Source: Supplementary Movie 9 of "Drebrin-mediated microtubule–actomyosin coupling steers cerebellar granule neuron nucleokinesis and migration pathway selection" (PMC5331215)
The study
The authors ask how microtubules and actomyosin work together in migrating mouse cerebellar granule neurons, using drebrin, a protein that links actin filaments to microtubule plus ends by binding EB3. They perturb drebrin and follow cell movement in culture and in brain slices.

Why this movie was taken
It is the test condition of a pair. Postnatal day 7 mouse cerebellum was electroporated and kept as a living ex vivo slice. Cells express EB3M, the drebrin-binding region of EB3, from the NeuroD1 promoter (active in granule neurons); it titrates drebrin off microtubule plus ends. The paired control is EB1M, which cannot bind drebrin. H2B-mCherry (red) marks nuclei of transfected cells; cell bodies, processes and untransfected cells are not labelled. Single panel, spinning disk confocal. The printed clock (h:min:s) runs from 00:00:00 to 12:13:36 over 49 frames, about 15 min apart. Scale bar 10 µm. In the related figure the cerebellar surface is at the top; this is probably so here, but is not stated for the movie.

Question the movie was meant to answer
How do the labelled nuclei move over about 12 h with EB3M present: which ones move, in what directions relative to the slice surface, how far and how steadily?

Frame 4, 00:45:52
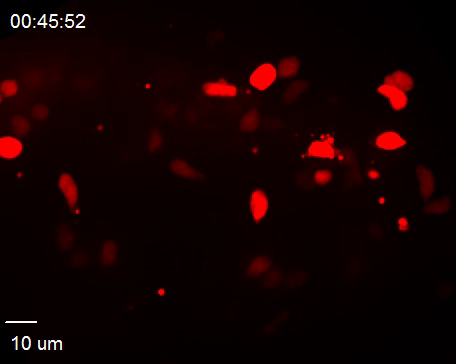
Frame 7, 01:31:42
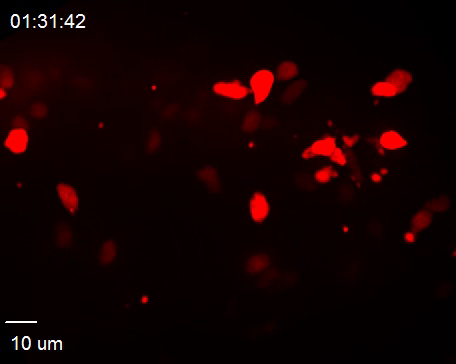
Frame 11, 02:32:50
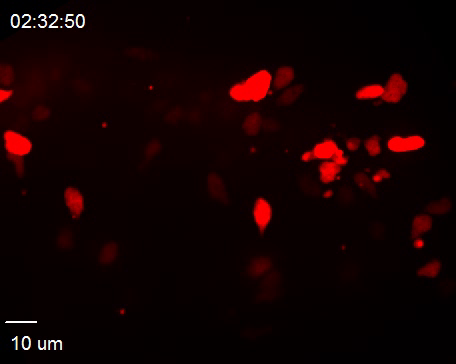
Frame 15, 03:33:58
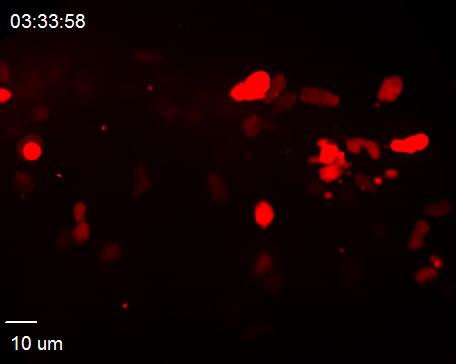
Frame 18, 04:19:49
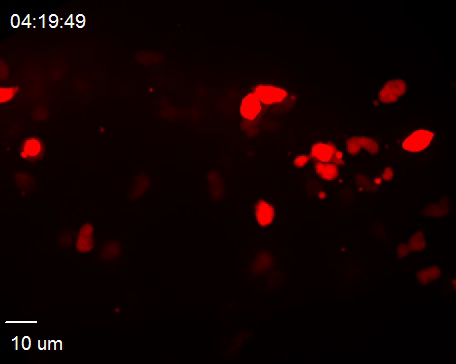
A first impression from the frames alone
A dim neighbouring body brightens and enlarges as the dying cell sheds H2B, then the two gather into one rounded mass. Seen: the lower body is small and dim in frames 1-4. It becomes clearly brighter and larger between frames 7 and 13, when the dying cell's H2B-positive patches spread and then disappear. From about frame 38 the clump and this body draw together, and by frame 49 they form nearly one rounded mass. Fragmentation therefore reverses into gathering over about 11 h. Known: dying cells are cleared by phagocytes. Inference: the lower body may be a phagocyte compartment, or a neighbouring cell that took up H2B-mCherry. If H2B were incorporated into a recipient nucleus, 'transfected' nuclei near corpses would be false positives for tracking. Debris sliding over a dim nucleus, or a focus change, is simpler.

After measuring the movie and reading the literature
Dying neuron's fragments regather into one round mass
In one event in one movie, a dying, labelled mouse cerebellar neuron shed pieces, one piece joined a small bright body beside it, and about 11 hours later both had rounded into a single mass; this fits ordinary cell death and debris handling, but which cell or process gathers the pieces is untested.

Untested first: without unsaturated stacks, a phagocyte marker or photoconversion, neither the donor nor the agent that gathers the debris can be proved. Everything below rests on one event in one movie.

A very bright granule-neuron nucleus fragments at 46 min (frame 4). The first reader saw a dim body beneath it brighten and grow, and the two form one round mass about 11 h later. Both are in the pixels, but the timing changes on measurement. The lower body's core rises from 149 to 179 in frames 1-3, before shedding, and saturates by frame 6. In frames 1-5 its half-maximum area falls from 175 to 134 pixels, suggesting condensation; but aperture signal also rises 28%, so a small axial move or real gain may add. Controls show no common rise, although one dim object rose from 46 to 61 and fell again, and a small spot fluctuated. Between frames 5 and 10 the body doubles in area and clipped signal while one patch of debris merges with it. A second patch, frames 12-14, left no lasting gain. How much left the dying cell is unmeasurable because it is saturated.

Regathering is gradual: 1116 pixels at frame 21, about 1000 at frame 39, 776 at frame 49. The fastest step coincides with a shift of the whole field, so part may be a changed view.

One other dying nucleus, at the left edge, also becomes a core in a dim round envelope: 2 of 2 followed here. The comparison is imperfect, because a dim object overlapped that cell at frames 8-9. A look-alike body is in the EB1M slice, its death unseen. Nearby arch-shaped debris instead became coreless balls. So the form is no evidence of a newly labelled living nucleus, and no EB3M effect is shown.

Fig. 4b shows this clump unremarked; at 12 h its inset has a red core in a yellow envelope, but green is undefined. Text, supplement text and review file do not discuss death in these slices.

Best reading, about 60%: condensation and merging of dying-cell debris, perhaps inside an unlabelled phagocyte. Fragmentation followed by collection is known from zebrafish microglia and phagocytic cups from developing cerebellum, though fewer at this age. What is left is one further example and a modest caution: by 12 h the clump resembles a single still nucleus. Fig. 4b gives it no arrowhead; whether it was tracked is unknown.

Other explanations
1) A phagocyte gathers and compacts the fragments, about 25% as the driver; compatible with the best explanation. For: fragments reshape for hours; an arch-shaped patch (frames 12-22) pinches at about frames 22-24 and forms smooth balls by frame 32. Against: no marker; little signal loss over about 11 h (clipped, weak); free debris also rounds. 2) Axial motion or overlap only, about 12%: stacks are 10 um, 13 sections, and the text does not say whether the movie is a projection. For: the body shifts about 5 px upward in frames 1-4 while brightening; single control objects also vary; the last rounding coincides with field shift. Against: the gain lasts for hours after the patches move and the adjacent dim body is stable. 3) H2B incorporated into a living recipient nucleus, about 3%: the body is condensed and ends in the merged mass; not directly tested. 4) Field-wide gain, bleaching or display change: does not fit, since no common rise is seen in the controls.

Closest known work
Nearest, opened in passages: PMC4553390: live zebrafish spinal neurons shrink, fragment and are engulfed by microglia in phagosome-like structures about 10 um in size. Same: fragmentation then collection over time. Different: induced death, labelled phagocyte, zebrafish. Also opened in passages: PMC13250125: about 5 um phagosomes with neuronal material retract to the microglial body; it cites fusion into one compartment, the gastrosome. PMC4596010: developing rat cerebellum, some microglial phagocytic cups hold fragmented nuclei and cleaved caspase-3; fixed tissue, cups peak P17-P19, about fourfold fewer in the first week, which counts against an easy microglial reading at this age. PMC13328424: neuronal micronuclei taken up by microglia in aged brain, citing transfer during development; not corpse debris. Abstract only: PMC10820749, Mueller glia pass dying cells to microglia. Left as new: only one unmarked example, in a P7 mouse cerebellar slice, of H2B-labelled pieces merging and rounding over about 11 h; no new mechanism.

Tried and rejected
Field-wide focus, gain or bleaching as cause (controls show no common rise, though single objects vary). H2B mass balance (impossible: saturation). Sharp reversal at frame 38 (gradual from about frame 21, fastest at 46-49 during field shift). Small-spot counts as a death index: main 6-23, EB1M 6-25 per frame, no useful difference, not validated. EB3M specificity: not supported, 1 look-alike body in EB1M. EB3M culture movie as a test: no death in sampled frames. Second patch as a further donor: no lasting gain.

